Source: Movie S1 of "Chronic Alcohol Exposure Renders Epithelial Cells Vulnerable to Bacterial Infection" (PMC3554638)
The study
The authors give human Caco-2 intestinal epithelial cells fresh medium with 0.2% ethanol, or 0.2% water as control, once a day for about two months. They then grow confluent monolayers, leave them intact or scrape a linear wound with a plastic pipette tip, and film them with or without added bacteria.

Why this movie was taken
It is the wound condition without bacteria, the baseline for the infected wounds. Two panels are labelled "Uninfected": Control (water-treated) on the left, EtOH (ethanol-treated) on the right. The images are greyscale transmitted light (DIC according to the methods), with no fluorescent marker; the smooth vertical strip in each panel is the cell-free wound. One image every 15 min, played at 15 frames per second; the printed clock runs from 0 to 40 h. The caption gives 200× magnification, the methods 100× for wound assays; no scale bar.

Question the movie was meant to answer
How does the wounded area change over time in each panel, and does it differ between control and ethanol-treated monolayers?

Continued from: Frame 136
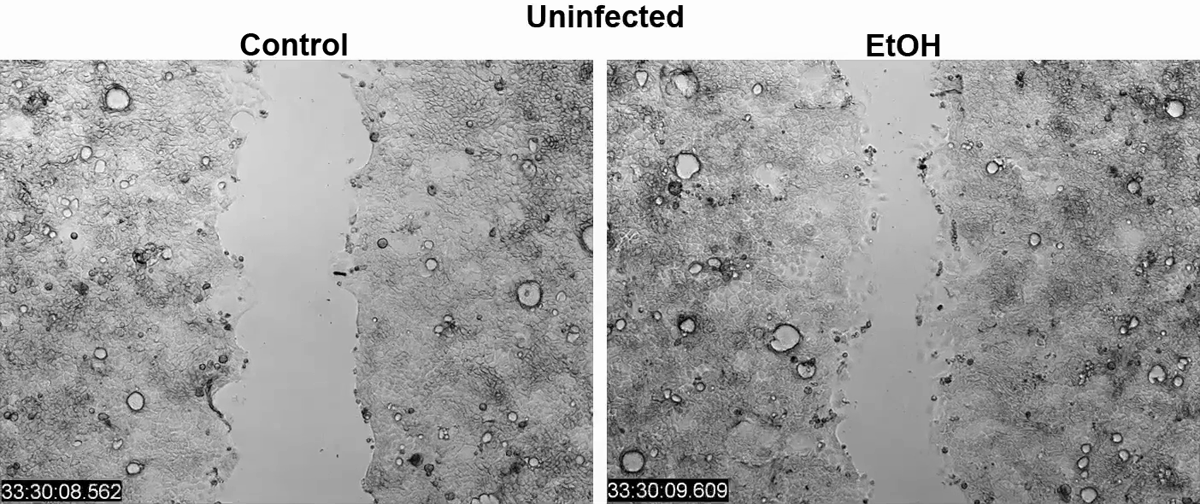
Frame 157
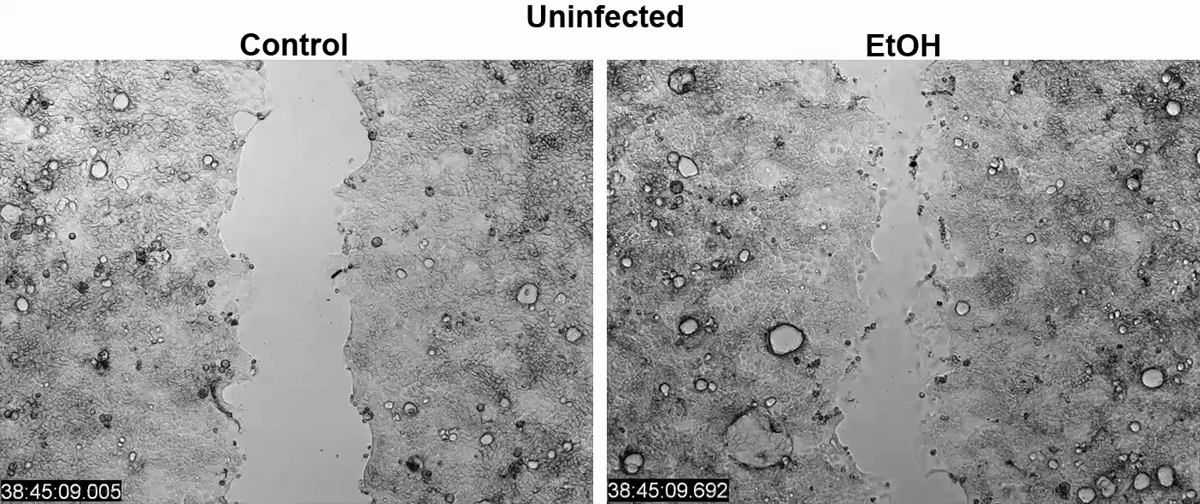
Both sheets are still closing by collective crawling, and the ethanol sheet gains clearly more ground. In its upper half, pale flattened cells from both margins narrow the gap to a thin channel without clearly meeting. The debris clump on the right margin travels inward, probably carried by border cells. The control gap loses less than a tenth. On its left margin, a border cell extends a thin process across the mouth of the arc beside the pointed corner. By about 36 hours the process joins the corner, enclosing a small bare bay, and it later straightens like a strand under tension.

In the ethanol sheet, the faintly outlined patch behind the left margin gains a strong dark rim over several hours. It looks like a dome, which in other epithelia encloses a fluid-filled lumen under pressure (PMC10690596): cells that pump ions and water basally probably lift a still-sealed sheet off the substrate. A body higher up collapses within two hours, then rounds up again, suggesting leakage, resealing and refilling. In the control, one body shrinks over hours and another vanishes within an hour, so loss is not peculiar to ethanol.

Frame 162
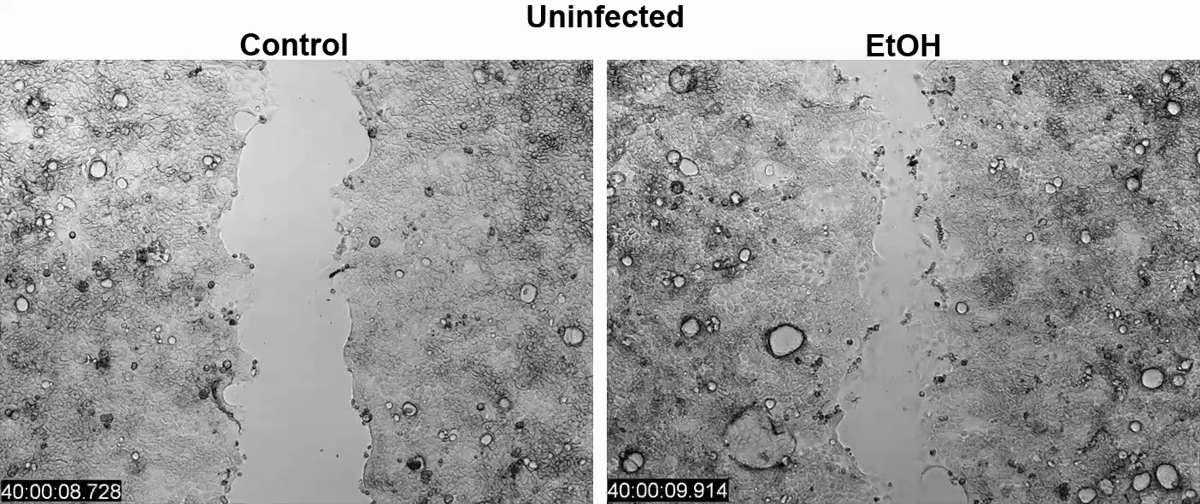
Both sheets are still in slow collective crawling as filming ends, and neither margin advances clearly beyond the uncertainty in placing it. Neither wound has closed after 40 hours. The control keeps a broad cell-free strip about half as wide as at the start, while flattened ethanol cells still flank a thin channel, about a quarter of their original gap, without clearly meeting across it. The ethanol wound began about an eighth narrower, but its margins have together travelled roughly a third farther, so the narrower start does not explain the outcome. The movie gives no sign of an ethanol delay; with one field per condition, it cannot show that ethanol speeds repair.

Fluid turnover continues behind the ethanol sheet's left edge. A bright speck within a pale patch opens into a clear, squarish body within half an hour, then holds its size. Farther down, the larger of two neighbouring bodies vanishes within 15 minutes while its smaller partner persists, and a nearby cluster opens into several lobes. Local filling and sudden leakage from lumens or vacuoles fit best. The broad dome persists, suggesting its cells remain sealed.

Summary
Border cells lost neighbours along the wound and narrowed it by restitution, flattening and crawling while still attached to the sheets behind them. At 0 h both gaps were bare; both then shrank steadily from the first hours, without a visible lag. By about 6 h each gap had lost roughly a seventh of its width, and by 17.5 h about a third. The control sheet then slowed, still leaving roughly half its original gap at 40 h. Ethanol-treated cells kept their pace better, spreading from both margins until a thin channel of about a quarter remained. Lamellipodia and integrin turnover probably powered this movement but were not resolved, and any contribution from division could not be measured. Meanwhile, clear, dark-rimmed bodies filled, merged and collapsed inside both sheets, multiplying from about 6-8 h with ethanol and some hours later in the control. A broad dome, faint from about 25 h, gained a dark rim in the ethanol sheet by 38.75 h. Most of each sheet stayed continuous, so wound closure and probable fluid transport proceeded together.

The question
The movie answers this partly. Both wounds shrink throughout, and neither closes (compare 0, 6.25, 17.5, 28.25 and 40 h). Absolute losses are similar through 17.5 h. From then on the ethanol gap shrinks faster, and by 40 h it is clearly the narrower. It started about an eighth narrower, but that does not account for the final difference, because its margins together advance roughly a third farther than the control's. Long-term ethanol therefore causes no visible delay in this uninfected wound. Whether it speeds repair remains open: there is one field per condition, the late ethanol edges are pale and hard to place, and wound widths were unequal.

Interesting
1. Cells in both sheets form clear bodies that repeatedly fill, partition and collapse, and ethanol cells later raise a dome. This probably reflects ion-driven fluid transport and leakage (moderate confidence; swollen dying cells remain possible). Confocal z-stacks with ZO-1 and viability dyes, plus ouabain to block the Na⁺/K⁺ pump, would test it.

2. Late ethanol border cells look flatter and paler, and from about 18 h their sheet advances faster than the slowing control. Ethanol may loosen adhesion or promote spreading, or this field may simply differ (low confidence). Replicate wounds of equal width, E-cadherin and paxillin staining, and EdU labelling to assess division would distinguish these.

3. Control margins change from ragged to smooth, inward-bowed arcs between projecting points by 40 h, and at about 36 h a thin cell process bridges one arc, enclosing a bare bay and then straightening. Tension along the edge, perhaps from an actomyosin cable, could shape the arcs and restrain advance (low to moderate confidence). Phospho-myosin staining, laser cuts across an arc or the strand, or blebbistatin would test this.

